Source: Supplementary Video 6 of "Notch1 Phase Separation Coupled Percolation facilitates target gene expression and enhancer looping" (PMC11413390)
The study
The authors use OptoNotch, a light-controlled construct in which blue light triggers cleavage that frees the Notch1 intracellular domain (N1ICD) from the plasma membrane so it can enter the nucleus. They image the nuclear N1ICD foci, which they call condensates, in living human cells.

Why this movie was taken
It is part of the description of single foci at super-resolution. It follows one N1ICD condensate, apparently in a live OptoNotch-activated HEK293 cell (the cell line is not stated for this movie). White signal is N1ICD, tagged with the green fluorescent protein mEmerald and shown in greyscale. Images appear to be SRRF super-resolution reconstructions of a single optical section. Single panel; 17 frames over 16 min, so about 1 min apart; clock at top left in min:s. The number in the centre is an overlaid label giving the volume measured for that frame, not signal. The legend gives the scale bar as 1 µm, but the printed volumes would fit a bar nearer 0.5 µm, so the scale is uncertain.

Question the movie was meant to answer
Do the size, shape and N1ICD signal distribution of a single condensate change or stay constant over time, and how?

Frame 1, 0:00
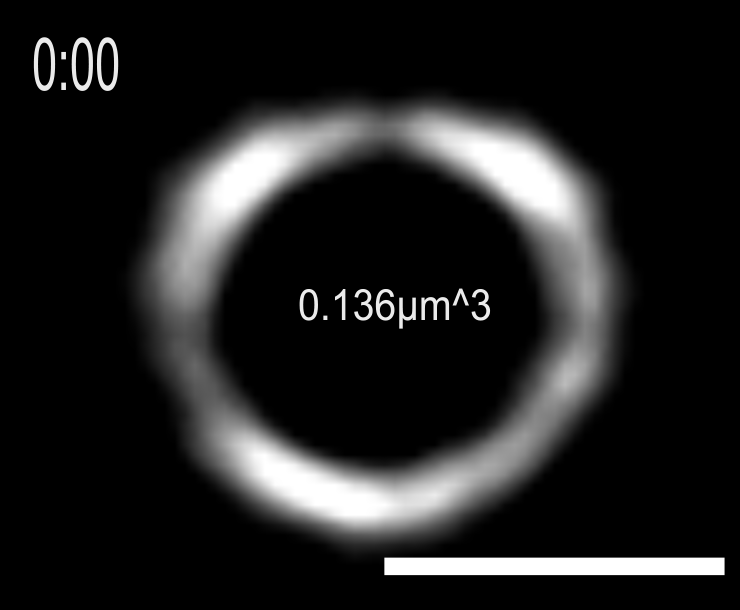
Notch1 normally works as a membrane receptor whose intracellular domain, N1ICD, is cut free when ligand binds. N1ICD then enters the nucleus, joins the DNA-binding protein RBPJ and the coactivator MAML, and recruits p300 to switch on target genes. OptoNotch replaces the ligand with blue light, so the cell releases mEmerald-tagged N1ICD on command. In the nucleus N1ICD gathers into foci, probably through weak, multivalent contacts involving its disordered regions and its partners. The movie asks whether one such condensate holds its size, shape and internal arrangement over 16 minutes or keeps remodelling.

At the start the condensate is already formed, and its N1ICD lies in a closed, nearly round shell around a core with little detectable signal. The printed 0.136 µm³ corresponds to a sphere about 0.64 µm across. The roundness would suit a body shaped by surface tension, but one frame cannot show fluidity. N1ICD is unevenly spread along the shell, with three dense arcs joined by weaker stretches, including a thin one between the two upper arcs. The core may hold other molecules that exclude N1ICD, perhaps RNA, chromatin or partner proteins, though none is labelled; SRRF can also exaggerate hollowness and patchiness.

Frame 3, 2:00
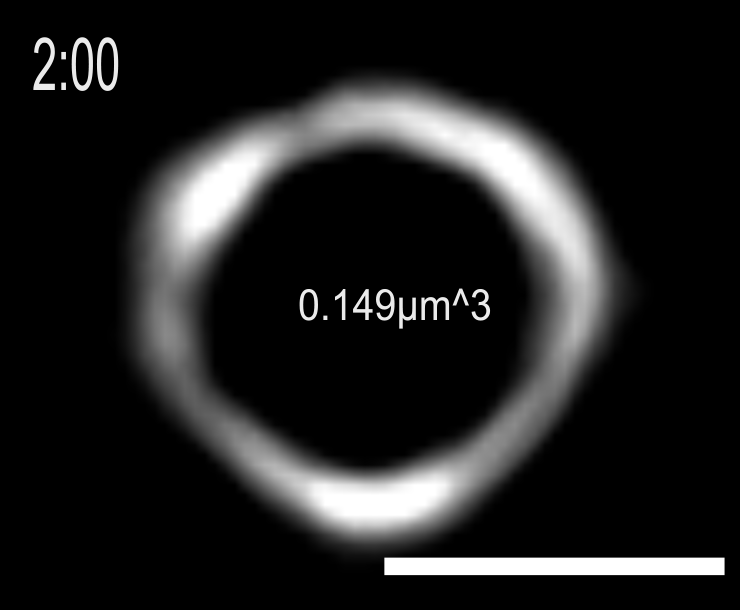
The condensate keeps its shell-and-core organisation while N1ICD is redistributed within the shell, over a minute or less. The dense arc on the upper right flank first shifts down that side, then spreads back over the top, filling the earlier thin stretch, while a new weak stretch appears beside the upper left arc. Meanwhile the lower arc moves the opposite way around the shell, to the base, so in-plane rotation of a rigid body cannot explain the pattern. N1ICD is probably moving along the shell or exchanging with the nucleoplasm, although a tilt, focus drift or SRRF noise could contribute.

The outline becomes slightly angular, perhaps because surrounding chromatin presses on or tethers a deformable body. The printed volume rises from 0.136 through 0.141 to 0.149 µm³, only about 3% in equivalent diameter (roughly 20 nm), too little to establish growth by N1ICD recruitment.

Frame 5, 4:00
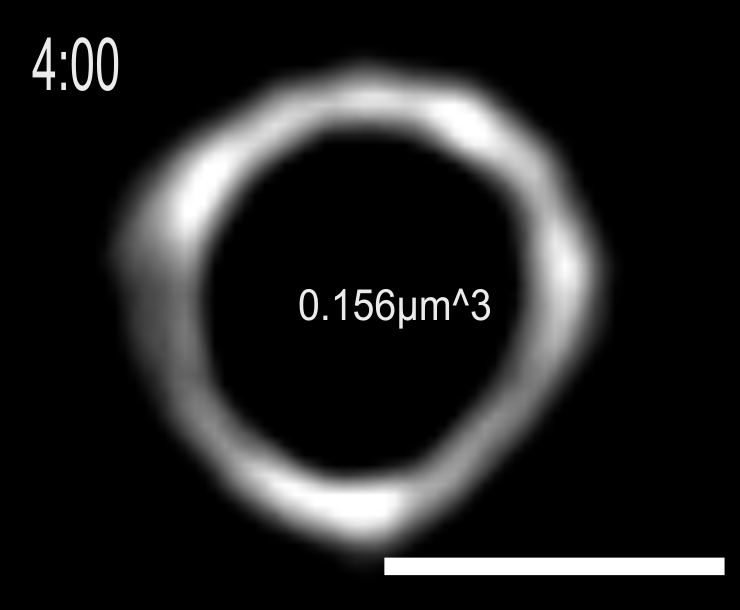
N1ICD keeps redistributing around a persistent shell, with local rearrangement rather than turning of the whole condensate. The long dense arc on the upper right resolves into two by 3:00, one nearer the top and one on the right flank, and both remain at 4:00. Meanwhile the weak stretch beside the upper left arc fills in. The upper left and basal arcs persist, though the basal one extends toward the lower left by 4:00, so N1ICD may be held longer at some sites, perhaps by binding partners or chromatin.

The condensate also changes shape: its core narrows by about 7% and lengthens by about 6% from top to base, going from slightly wide to slightly tall. That fits a deformable body squeezed or relaxing sideways, although tilt could do the same. The left shell broadens into a dim band as the core narrows, which could be loosely packed N1ICD or shell tilting out of the section. The right flank corner, already faintly visible at 2:00, now carries one of the dense patches, which makes random outline noise less likely there. The volume reaches 0.159, then eases to 0.156 µm³, so steady growth is not established.

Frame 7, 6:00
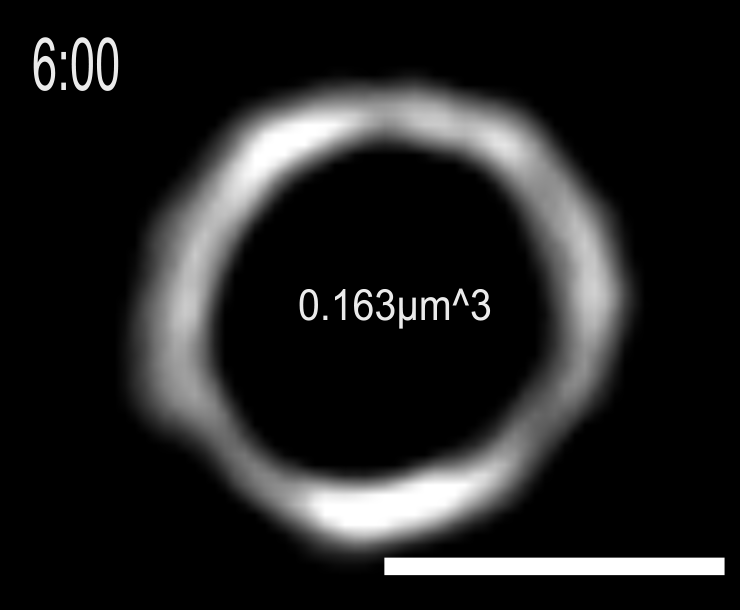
The condensate briefly contracts and rebounds in this section while N1ICD continues to move or exchange within its shell. At 5:00 the outline loses about 7% of its area, mostly in height, and the core about 8%; both recover by 6:00. The dense arcs shrink at 5:00 and total N1ICD signal falls by about 6%, so the focus may have moved off the widest plane, although a real contraction is possible.

Also at 5:00 the upper left arc fades as N1ICD fills the dim left flank, and the shell thins sharply at the lower left. A minute later that gap has partly refilled and a dense arc has returned, but nearer the top, while the top right and right flank patches weaken. This makes a fixed binding site at the upper left, suggested earlier, less likely. The base stays dense throughout, though its enrichment now extends toward the lower right instead of the lower left.

The gap closes and the shell regains its size together, so a focal shift could explain both; otherwise the shell can thin and refill locally. The printed volume dips only to 0.153, then reaches 0.163 µm³, about 20% above the start but only 6% in equivalent diameter (roughly 40 nm). That leans toward slight swelling or recruitment, but measurement drift remains possible.

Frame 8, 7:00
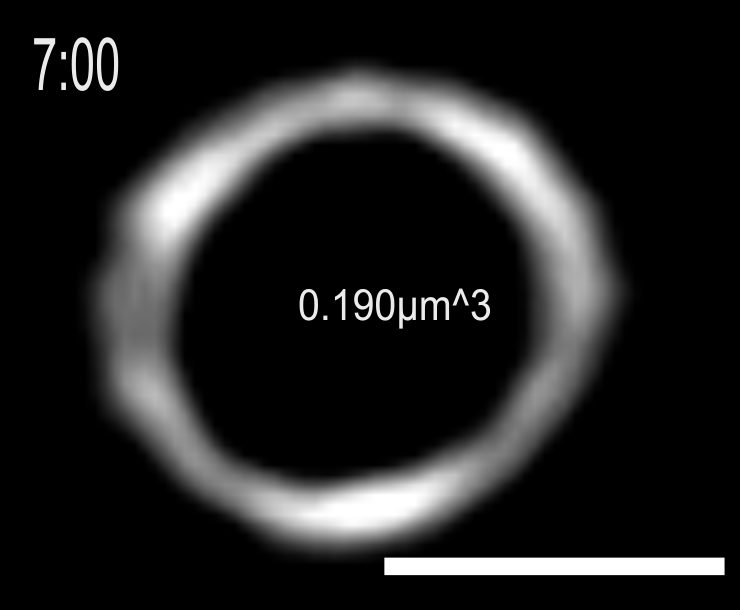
The condensate enlarges in its biggest step so far, and its unlabelled core expands with the shell. On the left flank the inner and outer boundaries move outward together, while the right flank shifts slightly inward, so the body widens and also displaces leftward. The shell keeps a similar thickness, so N1ICD accumulating on the outside alone would not explain this. Unlabelled molecules or water may be entering the core while N1ICD spreads or is added to cover the larger surface, though a focal shift toward the condensate's widest plane could give the same result.

The printed volume jumps from 0.163 to 0.190 µm³, about 17% in a minute and 40% above the start (roughly 12% in equivalent diameter). That strengthens the case for swelling, if it persists.

N1ICD keeps redistributing: the upper left arc moves down that shoulder, the upper right regains density and the left flank weakens. The base remains enriched, so its N1ICD may be better retained.

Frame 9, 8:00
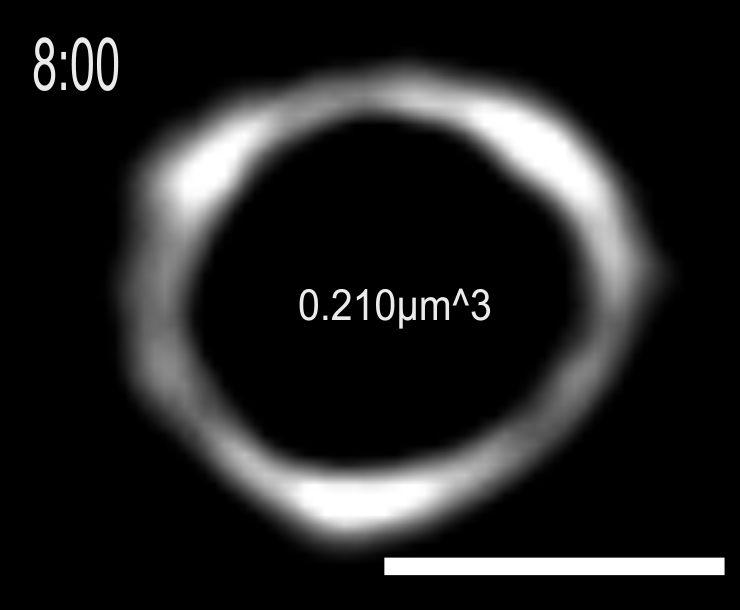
The condensate's unlabelled core stretches sideways at the expense of the N1ICD shell, while the body as a whole barely widens. The core becomes more oval, widening by roughly a tenth with almost no change in height, but the outer width rises only about 1% because the shell thins on both flanks. The whole condensate also shifts to the right, reversing its earlier leftward displacement, so that movement is separate from the stretching and could be drift of the sample. Water or unlabelled molecules may be pushing the core outward, or the shell may be compressed or tilted.

The printed volume rises from 0.190 to 0.210 µm³, 54% above the start (about 16% in equivalent diameter). The outline's area here grows by only about 2%, so most of that step would have to come from depth or from how the boundary was measured.

N1ICD remains concentrated in three arcs, at the upper left, upper right and base, close to where three arcs lay at the start. The upper right arc thickens while the shell thins across the top, consistent with local redistribution. The right flank draws into a dim point. Surface tension alone would round it off, so chromatin may be confining or tethering the condensate, though a reconstruction artefact could sharpen the tip.

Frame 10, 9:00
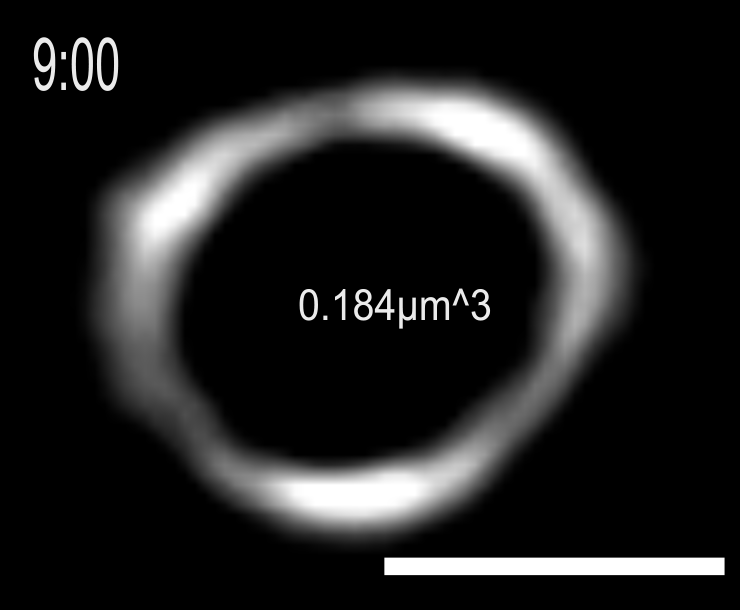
The condensate contracts and flattens, partly reversing the expansion of the last two minutes, and most of the area lost is in its unlabelled core. The core shrinks by about 6% in height and 5 to 6% in width, while the N1ICD shell keeps nearly the same area and broadens on both flanks, so the outer width barely changes as the outer height falls by about 5%. Water or unlabelled molecules may be leaving the core as the shell relaxes inward, though a focal shift could make the core look smaller. The printed volume falls from 0.210 to 0.184 µm³, still about 35% above the start. A reversal this large means that the earlier expansion cannot be read as steady growth by recruitment.

The condensate is now at its most oval, with the core about a fifth longer along its tilted long axis than across it, and the whole body has shifted left again. Its pointed right flank becomes blunter, as expected if a local pull or compression eased, but a dim corner develops at the upper left.

All three dense N1ICD arcs persist and shift anticlockwise together by about 7 degrees. Unlike the opposing movements seen early on, this could include a small rotation of the whole body, with N1ICD retained in the arcs for at least a minute.

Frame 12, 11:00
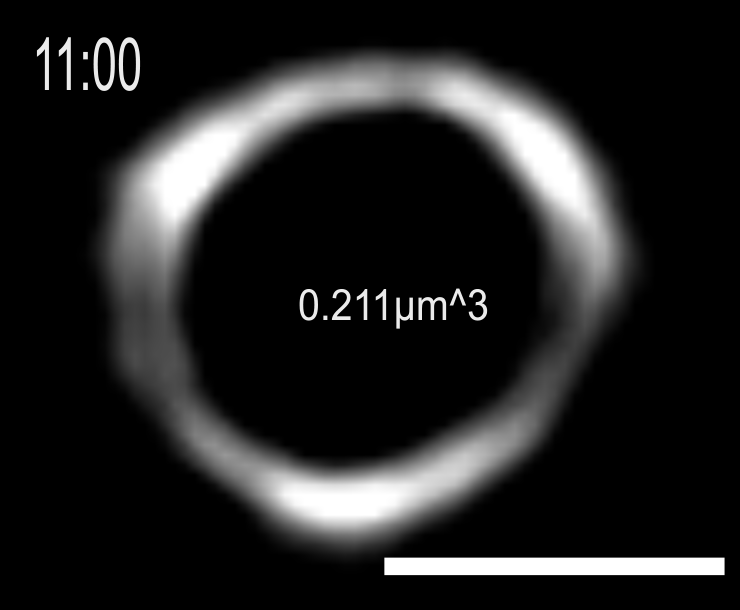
The condensate first rounds and then re-expands, mainly along its short axis. By 10:00 the core has grown taller and slightly narrower with no gain in area; by 11:00 its area rises by about 9% and both dimensions increase. Over the two minutes it gains roughly a tenth in height with almost no change in width, so it is rounder than at 9:00 but still slightly oval. Top and base move away from the centre in both minutes. Surface tension could favour the rounding as an external squeeze eases, with water or unlabelled molecules entering the core afterwards, though focal drift could contribute. The volume climbs from 0.184 through 0.191 to 0.211 µm³, regaining its 8:00 value. It has stayed well above its starting value since 7:00, so net enlargement with fluctuations fits best.

The three N1ICD arcs persist and swing back clockwise by 10:00, largely undoing the earlier anticlockwise shift, with the base moving least; they then hold their positions to 11:00. Such rocking could be small rotation or tilt of the whole body plus some redistribution, as both lower flanks weaken. The right flank point sharpens again at 10:00 and stays nearly in place while the arc approaches it, so surrounding chromatin may shape the outline there.

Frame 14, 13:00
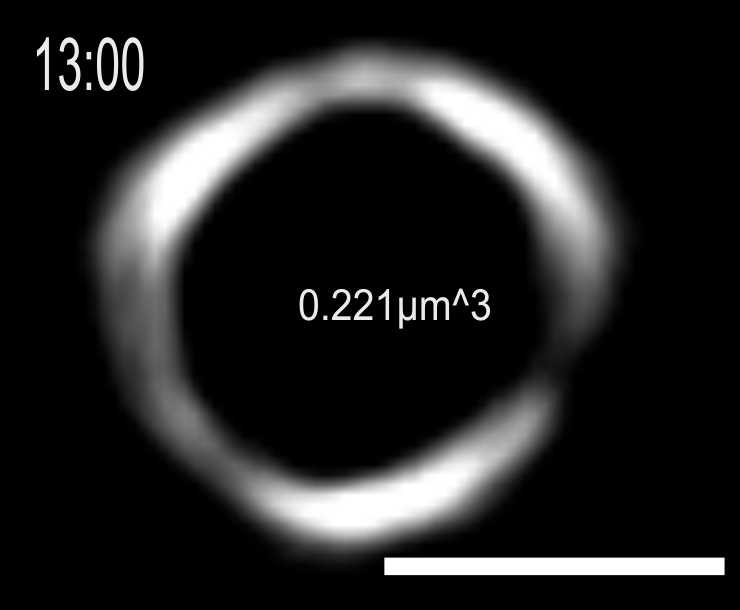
N1ICD becomes concentrated in three longer arcs as first one flank of the shell and then the other runs low. At 12:00 the left flank is the weakest stretch, but by 13:00 it has partly refilled while the lower right has almost lost detectable N1ICD, leaving a notch between the right flank and the basal arc. The basal arc has lengthened toward that gap and the upper right arc slightly back toward the top, so N1ICD is probably moving from weak stretches into denser neighbours, although local tilt could also dim them. Total N1ICD signal in the section does not fall, which argues against simple loss from the condensate. No N1ICD becomes detectable in the core, and whatever fills it need not be held in by a continuous N1ICD coat.

The volume rises through 0.217 to 0.221 µm³, 63% above the start (about 18% in equivalent diameter). The outline's area changes by less than 2% here, so further enlargement is not evident in this section.

The core keeps its slightly oval form at 12:00 and becomes rounder overall by 13:00, even as its upper right edge flattens along the dense arc. The right flank corner shifts upward toward that arc, weakening my suggestion of a lasting chromatin constraint at one place.

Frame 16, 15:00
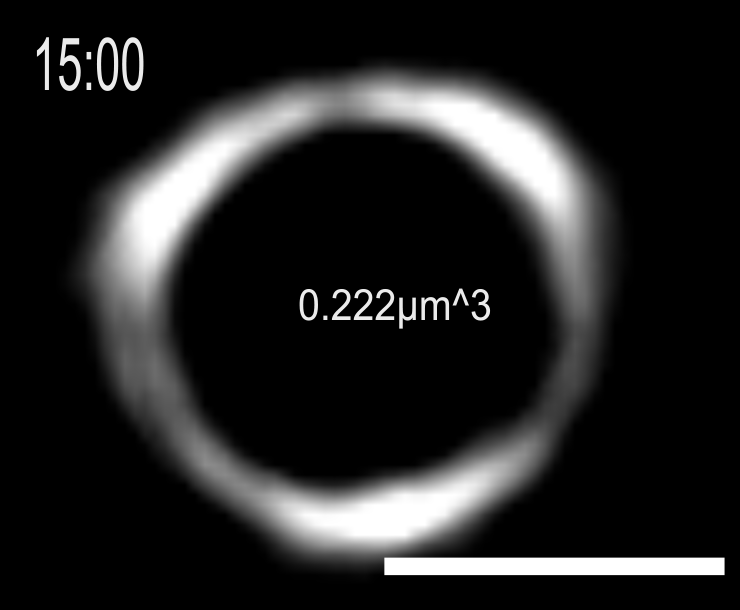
The N1ICD shell reseals after nearly breaking, while the condensate's size fluctuates around its enlarged state. At 14:00 the lower right stretch is still pinched to a barely detectable thread, yet the core widens by several percent with little change in height. By 15:00 a thin but continuous layer of N1ICD spans the gap, probably supplied along the shell from the adjacent arcs or from the nucleoplasm, although a focal shift could also restore it. The segmentation I described at 13:00 was therefore temporary, lasting about one to two minutes.

The printed volume peaks at 0.239 µm³, about 76% above the start, then returns to 0.222 µm³, leaving no net growth over these two minutes. The rise and fall are also visible in the section: from 14:00 to 15:00 the core loses about 3% in both width and height and the outline shrinks too, so this looks like a small overall contraction or focal shift rather than a change of shape.

The same three N1ICD arcs persist. The upper left one thins at its upper end, leaving its N1ICD concentrated down the shoulder, where a faint outward point shows, perhaps a local chromatin contact. Retention within dense regions thus coexists with faster exchange or movement elsewhere.

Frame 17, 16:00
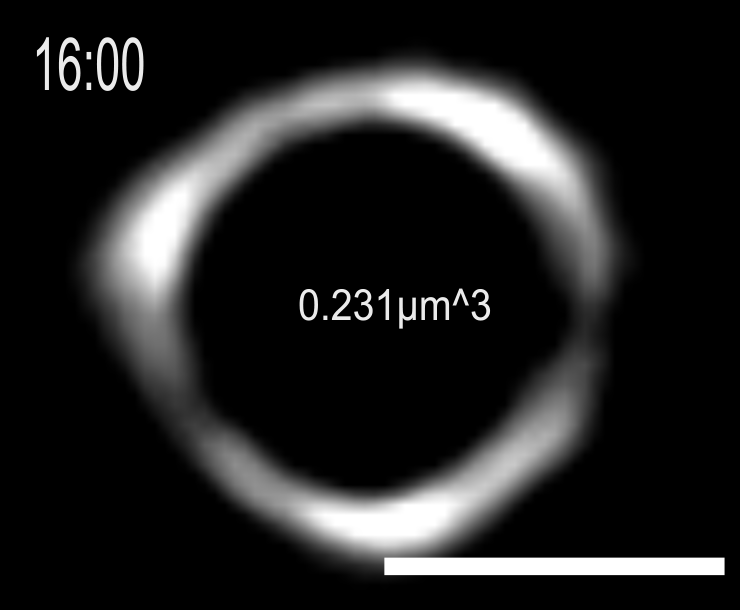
The condensate ends the movie enlarged, with its N1ICD shell still remodelling around a core that has become nearly round. The upper left and upper right arcs and the weak stretches on both flanks all shift anticlockwise, by roughly 7 to 12 degrees, which suggests that much of the shell turned together. The base barely moves, however, and the upper left arc shortens as N1ICD thins behind it, so local redistribution also contributes. The resealing at 15:00 did not secure the shell: the lower right fills further, but N1ICD now pinches nearly shut higher on the right flank, so the weak point moved rather than healed.

The left shoulder draws outward into a clearer point while the core's edge there barely moves. N1ICD may be accumulating locally, or a chromatin contact may be pulling on the shell, though tilt remains possible.

The printed volume rises to 0.231 µm³, within recent fluctuations but 70% above the start (about 19% in equivalent diameter), although the section does not grow in this last minute. Since the start its outline has grown by about a fifth in area, or 10% in equivalent diameter, so the visible enlargement is real but smaller than the printed volume implies. Over 16 minutes, the hollow organisation persists while size, outline and N1ICD distribution change, favouring a dynamic, deformable body without proving it liquid.

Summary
Notch1 is a membrane receptor whose freed intracellular domain, N1ICD, enters the nucleus and works with RBPJ and MAML to activate genes. In OptoNotch cells, light triggers that release. The movie starts afterwards, with a condensate already formed as an N1ICD shell around a core with little detectable signal. From 0:00 to 6:00 the shell stays nearly round while dense N1ICD arcs shift, fade and return within minutes; the section contracts briefly at 5:00, and the printed volume goes from 0.136 to 0.163 µm³. The body enlarges at 7:00, and at 8:00 the core widens further as the flanks of the shell thin (0.210 µm³). At 9:00 it shrinks and is most oval, then regains its size by 11:00. Three arcs persist from 7:00 while the left flank runs low at 12:00 and the lower right nearly breaks at 13:00–14:00. That stretch refills, but another on the right flank is thin at 16:00. Volume peaks at 0.239 µm³ (14:00) and ends at 0.231. N1ICD probably moves along the shell or exchanges with nucleoplasm: in this study's photobleaching movie, bleached N1ICD foci regain about half their signal within five minutes.

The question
All three properties change, while the hollow organisation persists. Printed volume rises about 70% overall, with reversals (largest at 9:00, another at 15:00). The outline grows by only about 20% in area, which would give about 30% in volume if growth were even in all directions; the rest must come from depth or the measurement. Shape goes from nearly round (0:00) to oval and pointed (8:00–9:00), then to a nearly round core within an angular outline (16:00). N1ICD shifts among dense and weak stretches throughout, most clearly in the near-break at 13:00 and its later refilling. The movie answers this partly: the changes are clear in this section, but focus drift, tilt and SRRF could contribute, true volume needs depth information, and one condensate cannot show what is typical. It does not establish fusion, liquidity or a mechanism.

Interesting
1. The core expands without shell thickening. Between 0:00 and 16:00 it widens by about 13–17% in both directions, while the outer boundary grows by 10–14%. This could mean entry of water, RNA or proteins rather than N1ICD accumulation alone. Whether the core is empty is unsettled: in this study's fusion movie, which shows a more diffuse image, a condensate's core still has about 60–70% of the rim signal. Moderate confidence in the expansion, low in an empty core; test with 3D STED, RNA dyes and labelled RBPJ, MAML and p300.

2. Three arcs lie in similar places at 0:00 and from 7:00 onward, while weak stretches change and the base stays enriched almost throughout. N1ICD may have slow and fast pools, with some held by partners or chromatin; in fixed cells MAML1 colocalises strongly with N1ICD foci and RBPJ only loosely (PMC13674738). A pattern that keeps its orientation could also be optical. Low to moderate confidence; test with single-molecule tracking, RBPJ- or MAML-binding mutants and fixed ring standards to exclude SRRF patterning.

3. Corners sharpen, blunt and shift, on the right flank (sharp at 8:00 and 10:00, shifted upward by 12:00–13:00) and left shoulder (16:00). Chromatin may transiently tether or squeeze the condensate; elsewhere, deforming the chromatin network deforms embedded nuclear condensates (PMC11574006). Low confidence; test by imaging labelled chromatin or a tagged Notch target locus alongside N1ICD, then altering chromatin compaction.

